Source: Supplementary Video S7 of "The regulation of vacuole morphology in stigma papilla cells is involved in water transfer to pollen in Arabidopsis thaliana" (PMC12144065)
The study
The authors film vacuoles in living papilla cells, the long cells at the tip of the Arabidopsis thaliana stigma that supply water to pollen. They compare unpollinated, pollinated, drug-treated and mutant cells, and separately measure pollen hydration.

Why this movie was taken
It is part of a wortmannin dose series (1 to 500 µM). Wortmannin inhibits PI3K and was reported earlier to induce vacuole fusion. Here an unpollinated cell, on a 35Spro-TTS::GFP (Col-0) pistil, was treated with 1 µM, the lowest dose, then air dried for at least 30 min before imaging. Green is GFP targeted to the tonoplast, the vacuole membrane. Single panel, confocal; the paper's figures use the medial slice of a five-slice stack and place the cell tip at the top. One frame every 10 s, clock 0 to 590 s. Scale bar 10 µm.

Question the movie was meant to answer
How do the shape and arrangement of the vacuoles behave over about 10 min in an unpollinated papilla cell given a low dose of wortmannin?

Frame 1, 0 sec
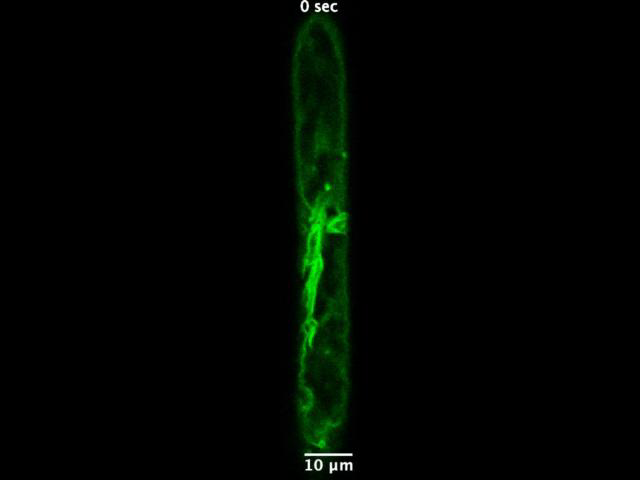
A stigma papilla is a single elongated cell whose vacuoles hold most of its water, the reserve it can draw on to hydrate pollen. The tonoplast separates that store from the cytoplasm. In living plant cells it is fluid, and actin-driven streaming commonly folds and stretches it into strands and sheets. GFP on the tonoplast therefore outlines the vacuoles, leaving their lumens dark. Wortmannin blocks PI3K and so lowers PI3P, a lipid that marks endosomal and vacuolar membranes; in earlier work this induced vacuole fusion. The test here is whether 1 µM is enough to simplify the vacuoles or still their membranes without pollen.

At the start the vacuolar system is uneven along the cell. Toward the tip, a thin tonoplast follows the cell edge around a wide dark interior, as expected of one large vacuole pressing the cytoplasm against the wall. In mid-cell, tonoplast gathers into a dense lengthwise bundle along one flank, with narrow dark gaps between its strands. These are probably tubular vacuoles or stacked folds squeezed around a cytoplasmic strand. Below, wavy membrane borders another wide lumen. So the vacuoles are not fully merged into one simple compartment, although a single slice cannot show whether these lumens connect, and one frame cannot reveal a drug effect.

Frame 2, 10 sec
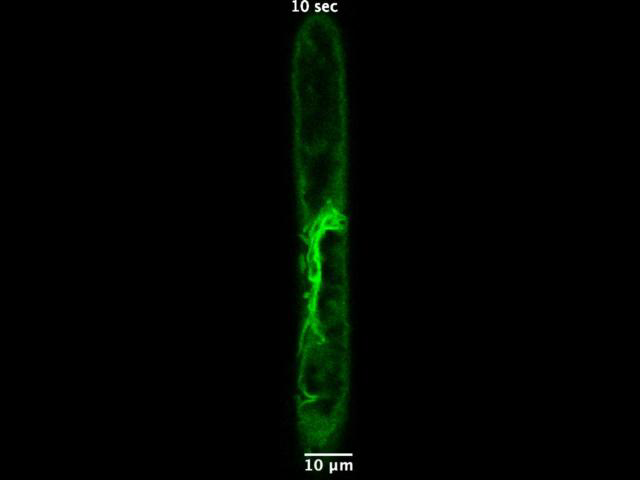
The tonoplast is being rearranged quickly, so 1 µM wortmannin has not frozen it. In 10 s the upper end of the mid-cell bundle has leaned about 3 µm toward the opposite flank and joined folds there that it met only along their lower edge before. Together they form an arch over the dark lumen below, while the bundle's middle stays in place. Actin-myosin streaming could easily produce this pace by dragging cytoplasm and the attached tonoplast. Part of the arch may instead have slid into the optical slice, and meeting membranes do not show that vacuoles fused.

Lower down, the bundle has thinned and splays into separate strands, and a hooked fold now projects into the lumen near the base, where the wavy border has changed shape. The large tip vacuole keeps its smooth outline. Remodelling is thus concentrated where membrane is most folded, probably along the main cytoplasmic strand, with no sign yet of simplification into one vacuole.

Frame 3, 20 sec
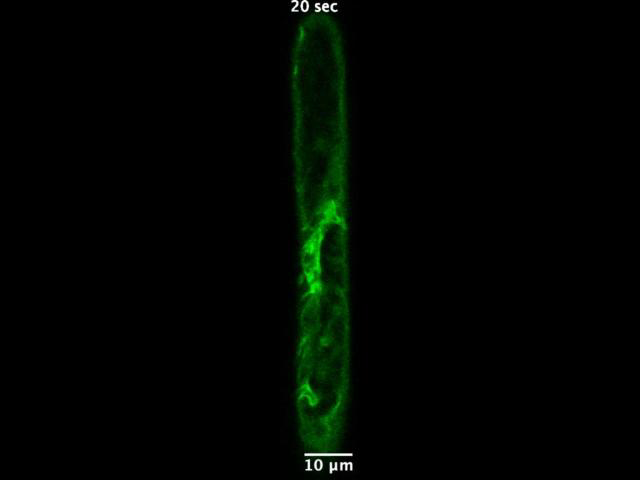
The mid-cell is losing folded tonoplast from this slice while a smaller amount builds up nearer the base. The tight parallel strands of the bundle have spread into a broader, looser mesh against the flank, and the arch has thinned but still spans the cell above the dark lumen. The gain near the base is only about a sixth of the mid-cell loss, so most of the missing folds have probably flattened, dispersed or left the slice rather than travelled basally. The mid-cell lumen keeps a sharp border, so this boundary outlasts the reshuffling of the folds beside it. The bundle's lower tail, continuous 10 s ago, has given way to faint, separate strands.

Near the base, the hooked fold has grown into a thicker zigzag, and a curved membrane opposite now outlines the bottom of a rounded lumen. Streaming cytoplasm is probably pulling slack membrane along the flank, although folds tilting through the slice would look similar. Short bright stretches of tonoplast also appear along one edge near the tip, perhaps cytoplasm passing there, while the tip vacuole itself stays wide and unfolded. No fusion is evident.

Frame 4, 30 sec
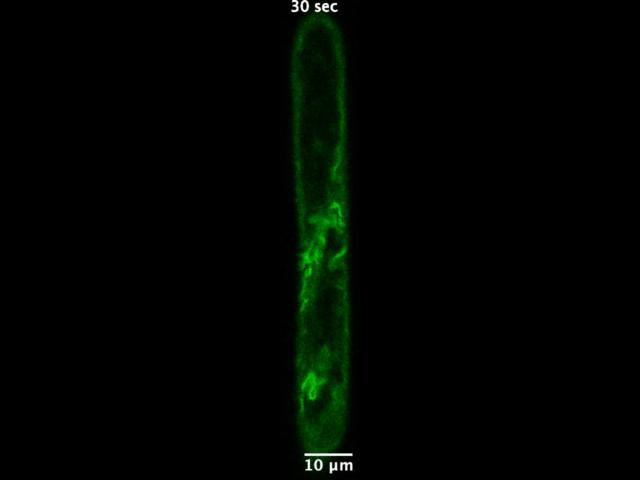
The mid-cell tonoplast is breaking out of its compact mesh into scattered folds on both flanks, so the vacuole surface is still being remodelled within 10 s. The strands have drawn toward one flank and trail farther down it. On the opposite flank, the arch's end has sharpened into a hooked fold, and a short curved membrane now projects into what was open lumen. The lumen's smooth border there has broken up, so my earlier suggestion that this boundary outlasts the reshuffling no longer holds.

The change also reaches upward: a wavy tonoplast stretch now stands away from the cell edge at the lower end of the tip vacuole, probably where cytoplasm is pushing between wall and vacuole. Near the base, the zigzag has folded into a compact loop, while the curved membrane opposite has faded. The loop could be a small vacuole or a fold cut across. Streaming remains the likeliest driver, and nothing yet suggests net fusion.

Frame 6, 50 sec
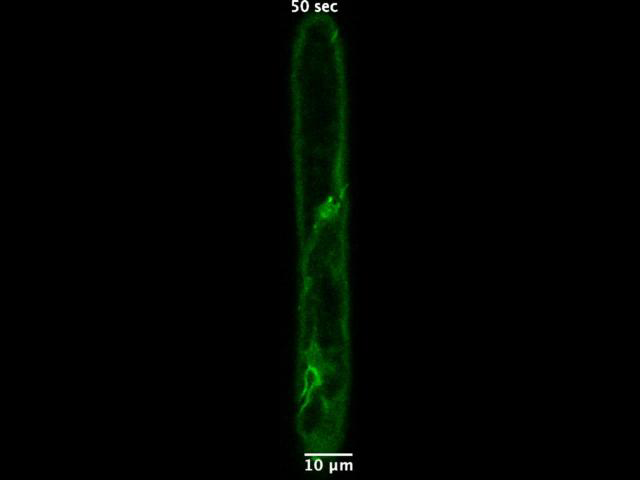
Mid-cell has shed most of its folds within 20 s, and what remains is an oblique partition between the tip vacuole and the lumen below. The mesh first thinned to a slanting, beaded band. Now a compact patch of tonoplast sits against one flank at the lower end of the tip vacuole, trailing a faint strand down to the opposite flank. This looks like a transvacuolar cytoplasmic strand with membrane gathered at one end, probably by streaming. The lumen below is smoother and longer, which is the first local simplification. Fusion could produce it, but so could folds moving out of the slice, and the partition argues against complete merging.

Near the base, the compact loop opened into an inverted V, then drew out into a hairpin whose two membranes run side by side toward the flank. That favours a fold or tubular vacuole over a small round one. Folding therefore persists there, and 1 µM wortmannin has still not stopped remodelling.

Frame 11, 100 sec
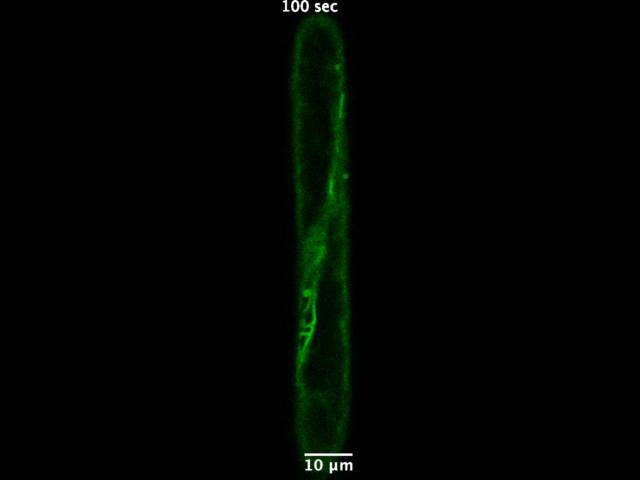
The papilla keeps redistributing its folded tonoplast along its length, now chiefly from the base back toward the tip. The basal hairpin first widened, then stretched into parallel strands. These pressed against the flank before the folded zone moved several micrometres up into mid-cell, fastest in the last 10 s. Short cross-membranes now bridge the strands and the flank like rungs, enclosing narrow dark spaces that may be small vacuoles or folds cut across.

Meanwhile the compact mid-cell patch broke up and gave way to a diffuse patch, probably cytoplasm or tonoplast lying nearly flat in the slice. That patch now belongs to a long oblique band running from the tip vacuole's flank to the folded bundle, consistent with one cytoplasmic strand carrying membrane along it.

The lumen toward the base is smoother, but mid-cell is folded again, so the simplification I noted there was temporary. Streaming best explains this shift, though folds may also have moved through the slice. At 1 µM wortmannin, the vacuoles remain dynamic, without clear net fusion.

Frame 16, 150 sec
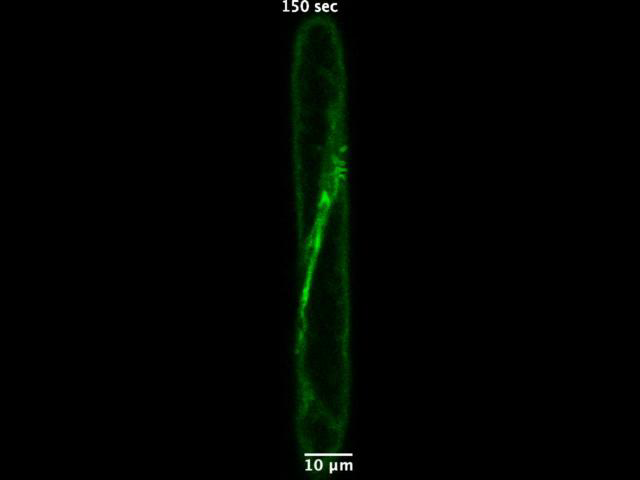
The papilla has packed its mid-cell folds into a long oblique transvacuolar strand, which reorganises tonoplast without removing it. The rung-like cross-membranes mostly closed up within 10 to 20 s, leaving short side spurs and narrow loops. This favours transient folds or tubules over stable small vacuoles. The diffuse band then narrowed and straightened, and its membrane-rich stretch extended toward the tip, probably as streaming along actin cables in the strand drew folds lengthwise.

Where the strand meets the flank beside the tip vacuole, small loops appeared from about 120 s and became a comb of short projections by 150 s. Folding has therefore partly moved to this junction, perhaps because membrane carried along the strand piles up there.

Near the base, a faint cross-partition sharpened by 120 to 130 s and tilted as its far end slid downward. The slice now contains at least three dark compartments, although one could be the nucleus and the vacuolar lumens may connect out of plane. Neither arrest nor clear fusion is evident at 1 µM.

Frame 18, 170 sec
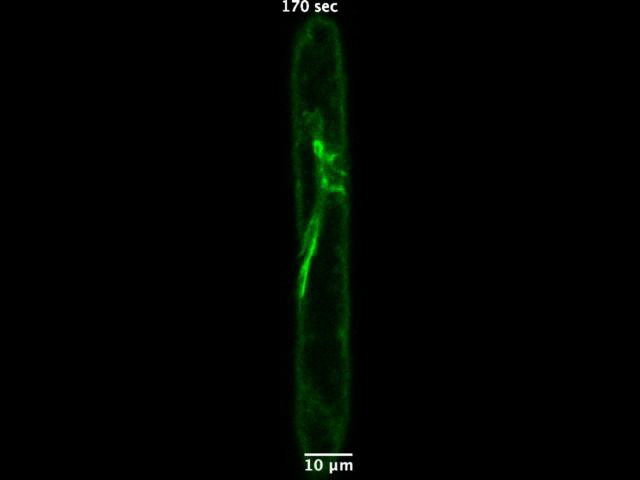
The papilla is now moving its folded tonoplast toward the tip and splitting it into two groups, one at the strand's upper junction and one in its lower part, with a fainter stretch between. The strand's bright lower end retreats tipward by about 5 µm in the last 10 s, a pace streaming could readily produce. As it goes, the strand opens into a narrow loop and then two side-by-side membranes, so it probably contains paired folds or a flattened tubule.

At the junction, the comb lasts less than 10 s in that form. By 160 s it is a thick column with a looped side branch; by 170 s the column ends in a small ring, with branches reaching toward the flank and fainter membrane extending tipward. The ring could be a small vacuole or a tubule in cross-section.

The basal partition fades, perhaps leaving the slice, while a short curved membrane appears at the previously smooth apex. Remodelling thus extends to the tip, with no clear net fusion.

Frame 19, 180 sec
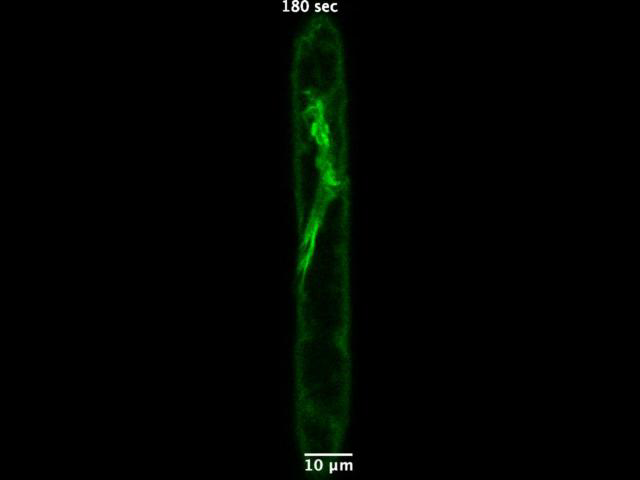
The papilla is driving its folded tonoplast farther tipward, into the space the wide tip vacuole occupied. In 10 s the membrane-rich front advances roughly 6 to 8 µm, a pace streaming along the strand could produce, though folds rising into the slice could add to it. The small ring at the end of the column gives way to a cluster of narrow, elongated loops, with a thicker stem and a curved side fold extending above it. That favours a tubule or crumpled sheet over a stable round vacuole, although the ring itself cannot be traced.

Farther down, the separate branches to the flank collapse into one compact junction, and the stretch between the two membrane groups fills in, so the split I described was brief. The strand's lower end frays into thin parallel membranes and dims, consistent with material leaving it for the tip side. At 1 µM, the tip vacuole is becoming more indented by folds, the opposite of net simplification.

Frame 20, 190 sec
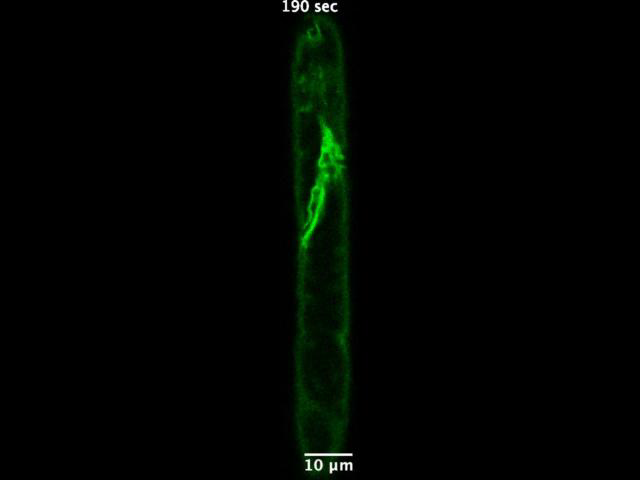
The papilla is gathering its folded tonoplast back around the flank junction, so the advance into the tip vacuole did not last. In 10 s the front withdraws by about 5 to 6 µm, and the strand's lower end moves tipward by a similar distance. Between them the elongated loops give way to a dense wedge of small folds fanning toward the flank, tapering to a point on the tip side. Opposing streams could pack membrane there, but faint patches left where the front had been suggest that some folds dispersed or left the slice.

Below the wedge, the frayed strand has resolved into two sharp, wavy membranes around a narrow dark space. This supports a flattened vacuolar tubule or paired fold, pinched where it meets the opposite flank. A small hooked membrane at the apex shows folding there too, though not whether it came from the withdrawn front. My reading of a progressively more indented tip vacuole was therefore premature; at 1 µM, folding remains reversible, without clear fusion.

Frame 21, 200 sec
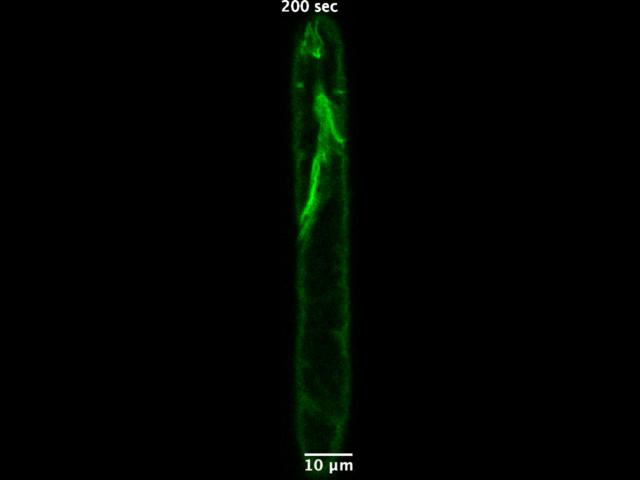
The papilla is unpacking the dense wedge and sending folded tonoplast tipward again, so that pile-up lasted only about 10 s. The wedge's small loops are replaced by a smoother, thick band whose peak lies roughly 6 µm nearer the tip, with one limb running down to the flank. The flank attachment has itself shifted several micrometres tipward, and dark lumen now occupies much of the space the wedge filled. Streaming could pull crumpled membrane taut in this way, though some folds may have left the slice.

The lower strand stays anchored near the opposite flank, but its paired membranes lie closer together, as if a flattened tubule or fold were being stretched or squeezed. Only a dimmer, diffuse stretch links it to the upper band. At the apex, the small hook has become a larger, angular loop, so folding is increasing there too, with no visible continuity to the band. At 1 µM, tonoplast still folds and unfolds within seconds, without clear fusion.

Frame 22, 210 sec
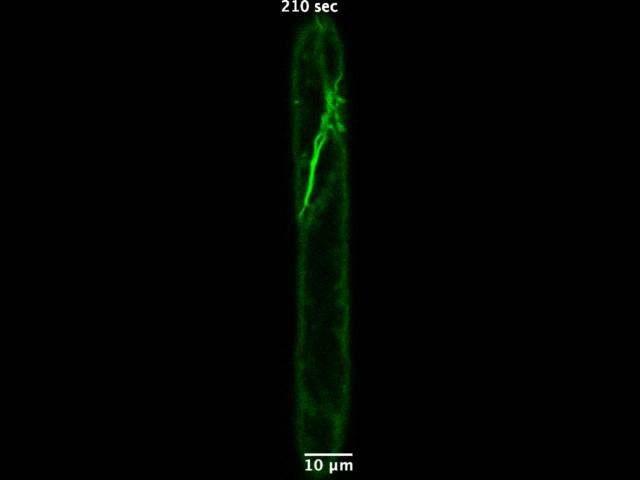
The papilla has drawn its lower strand taut while crumpling the tonoplast at the flank junction again, so stretching and folding now alternate along one cytoplasmic path. In mid-strand, the paired membranes and the slit between them have closed into a single sharp line. They separate only near the top, as a narrow loop. That fits a fold or flattened tubule being pulled thin, probably by actin-driven streaming, and closure below the resolution limit need not mean the membranes fused. The strand's lower end has also moved about 4 µm tipward.

Above it, the smooth band and its limb have given way to short, knobby branches joined directly to the strand, with a thin, wavy thread running tipward along the flank. The apical loop has shrunk to a small hook, and a faint line now leads from the apex toward the junction, perhaps a strand through which its membrane drained. The long lumen below remains largely unfolded. At 1 µM, remodelling continues without net simplification.

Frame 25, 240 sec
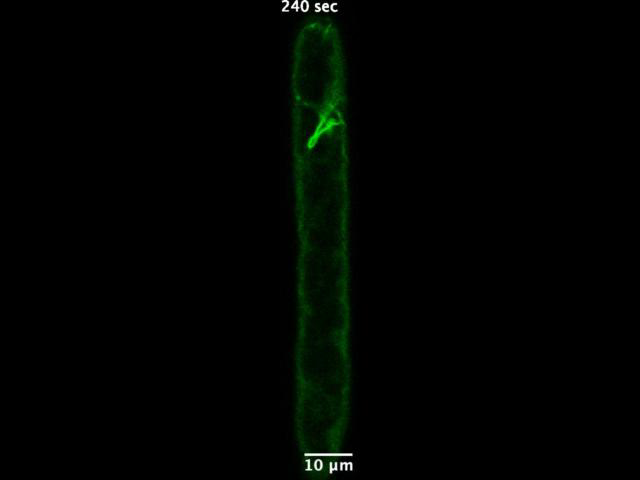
The papilla is shortening its taut strand into a compact, folded arm, and the strand's hold on the opposite flank is lost, at least in this slice. The lower end moves about 8 µm tipward in the first 10 s. A thin tail still reaches the flank at 230 s, but by 240 s the arm ends as a blunt, closed loop inside the lumen, while its flank junction has slid several micrometres toward the base. Loss of tension at one anchor would explain this, although tilting out of focus could also remove the tail. Paired membranes are again visible along much of the arm, so their close contact at 210 s need not have been fusion, although the single-line stretch may instead have been pulled out of view as the strand shortened.

A faint partition now crosses just above the arm, leaving a long, nearly unfolded lumen below. The line from the apex has shifted to the flank, so the tip vacuole looks undivided without necessarily having fused. Apical folds persist as two short pieces, weakening my suggestion that their membrane drained away.

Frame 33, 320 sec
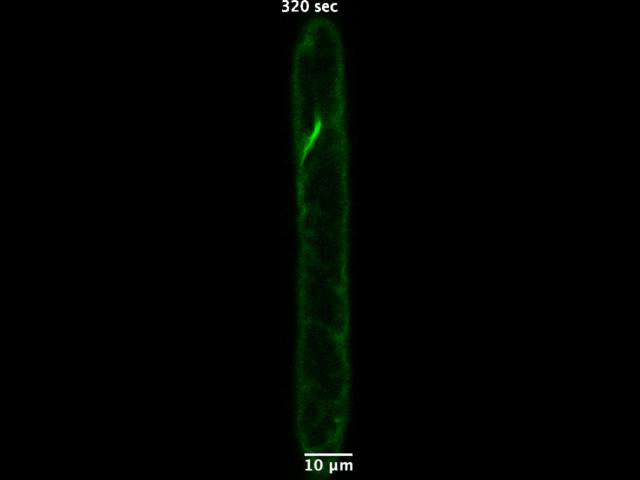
The papilla has transferred its folded tonoplast from one flank to the other, so the strand's anchors are being exchanged rather than simply lost. The arm stretches back to the opposite flank by 260 s, which makes the detachment I described at 240 s brief or only apparent. Within the next 10 s it retracts about 9 µm tipward into a hooked, looped web across the cell. A thicker strand next grows along the original flank toward the tip, and the loops open into branches.

Between 290 and 310 s those branches disappear from the slice. A narrow pair of membranes remains, attached to the opposite flank, and by 320 s it has closed into one bright line and slid 2 to 3 µm toward the base. Streaming along a different actin track could do this, though its free upper end probably continues out of focus.

The apical folds have faded to a diffuse patch, and a faint partition appears nearer the base. The slice looks simpler, but fusion is not shown, and earlier simplifications reversed.

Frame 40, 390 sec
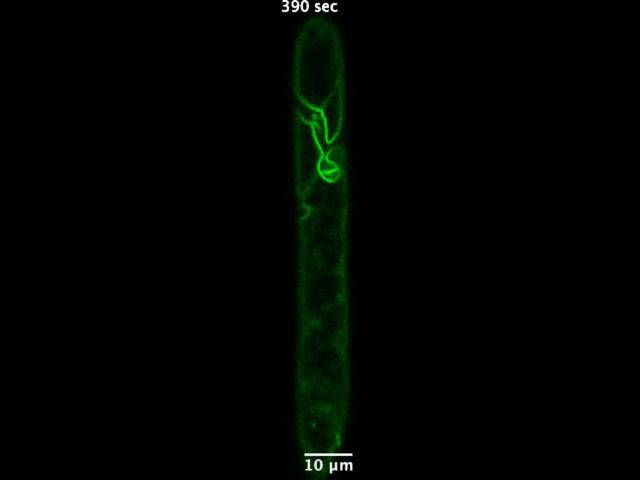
The papilla is rebuilding a folded boundary beneath its tip vacuole, reversing the simplification I noted at 320 s. The bright strand first slides about 4 µm toward the base, then leaves only a narrow loop by 340 s, as if its flank portion had drained away or left the slice. From 360 s, tonoplast continuous with the tip vacuole's edge gathers into a V. By 380 s, two membranes run side by side there, one closing the tip vacuole's lower end, so separate compartments with thin cytoplasm between them are likely, unless they connect out of plane.

In the last 10 s the membranes part, and the lower one extends about 8 µm baseward into a narrow neck and a rounded bulb crossed by a membrane. This could be a tonoplast invagination, like the "bulbs" reported in other plant cells, which are folded, multilayered and continuous with the main tonoplast [PMC4411111], or a tubule cut across. Streaming probably supplies the pull. A small hook on the flank below barely moves from 350 s, so remodelling is local. Net fusion remains unsupported.

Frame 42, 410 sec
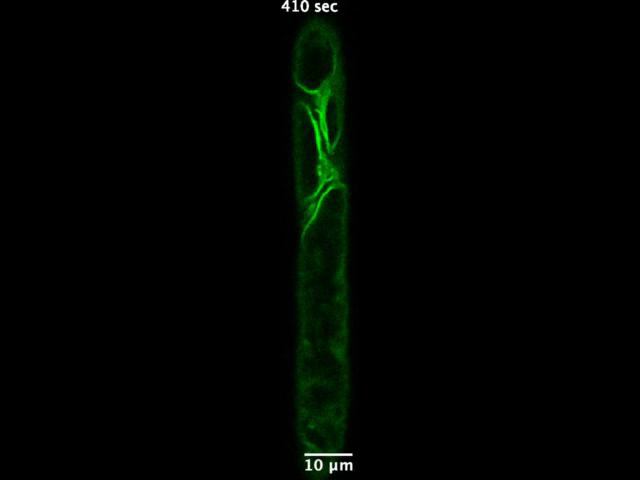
The papilla is now partitioning its upper half into more vacuolar compartments in this slice, the opposite of what net fusion would give. By 400 s a membrane closes the tip vacuole below, and the narrow pouch beside it has its own complete outline. By 410 s the tip vacuole is rounder, its lower border about 3 µm nearer the tip, and hazy signal fills the gap between it and one flank. This is probably cytoplasm streaming into the gap, or tonoplast lying flat in the slice.

The bulb loses its cross-membrane and round shape within 10 s, becoming an angular loop and then a diffuse, speckled patch. It was therefore a transient fold or invagination rather than a stable vacuole. From it, paired membranes reach the opposite flank where the small hook had been, so remodelling is less local than I suggested. The lower one now caps the long basal lumen from flank to flank, probably bordering a cytoplasmic bridge, though the lumens may still connect out of plane.

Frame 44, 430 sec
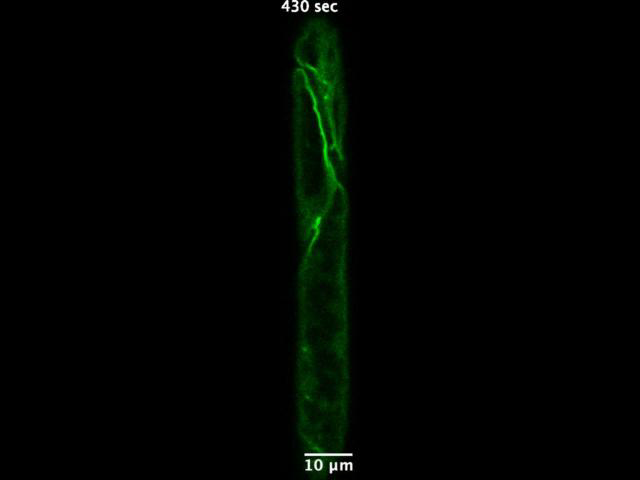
The papilla is filling its tip with cytoplasm while the elongated flank vacuole below extends into the vacated space. The tip vacuole's dark profile shrinks to about half its width by 420 s and to about a quarter by 430 s as hazy signal spreads beside it, and its lower border rises about 3 µm, briefly thickened as if folded. Meanwhile the flank vacuole's upper end advances roughly 7 µm tipward in 20 s. Such rapid shrinkage probably reflects vacuole displaced out of the slice by incoming cytoplasm, rather than lost water.

The speckled patch has disappeared by 420 s, replaced by smooth paired membranes. By 430 s the flank vacuole's inner border is one long, nearly straight line reaching the opposite flank, consistent with folds pulled out by streaming. The cap over the basal lumen fades in its middle, leaving a short, crumpled piece near one flank, but a faint line still joins them, so this is not fusion. The narrow pouch has lost its clear outline, so the extra partitioning I noted at 410 s was partly temporary.

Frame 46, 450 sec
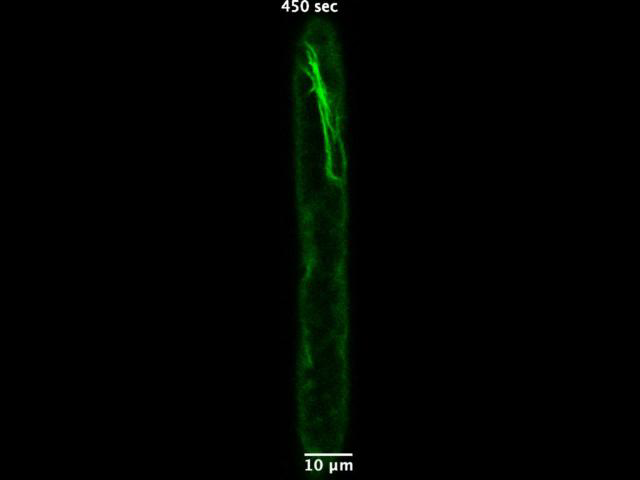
The papilla is gathering its upper tonoplast into one dense strand while the bright cap over the long basal lumen retracts. At 440 s the tip vacuole's lower border and the flank vacuole's inner border still run apart, with a narrow dark gap. Within 10 s they are replaced by a thick bundle with short spurs toward the flank and a hairpin foot on the opposite flank. Streaming probably pulled the membranes together, and their overlap would explain the bright signal.

The cap's remnant loses its link to the strand and slides about 5 to 7 µm baseward, then flattens against the cell edge. Yet the flank and basal lumens do not clearly merge. A faint oblique boundary still runs from the strand's foot to the opposite flank, with darker lumen above it and hazier contents below. The sharp membrane has probably given way to a thinner or tilted one bordering a cytoplasmic bridge.

The tip vacuole has almost no dark interior at 440 s, only a wide grey profile inside its membrane. By 450 s a narrow dark strip reappears beside the bundle. Cytoplasm or obliquely cut tonoplast therefore still fills most of the tip in this slice. Simplification is not shown at either end of the strand.

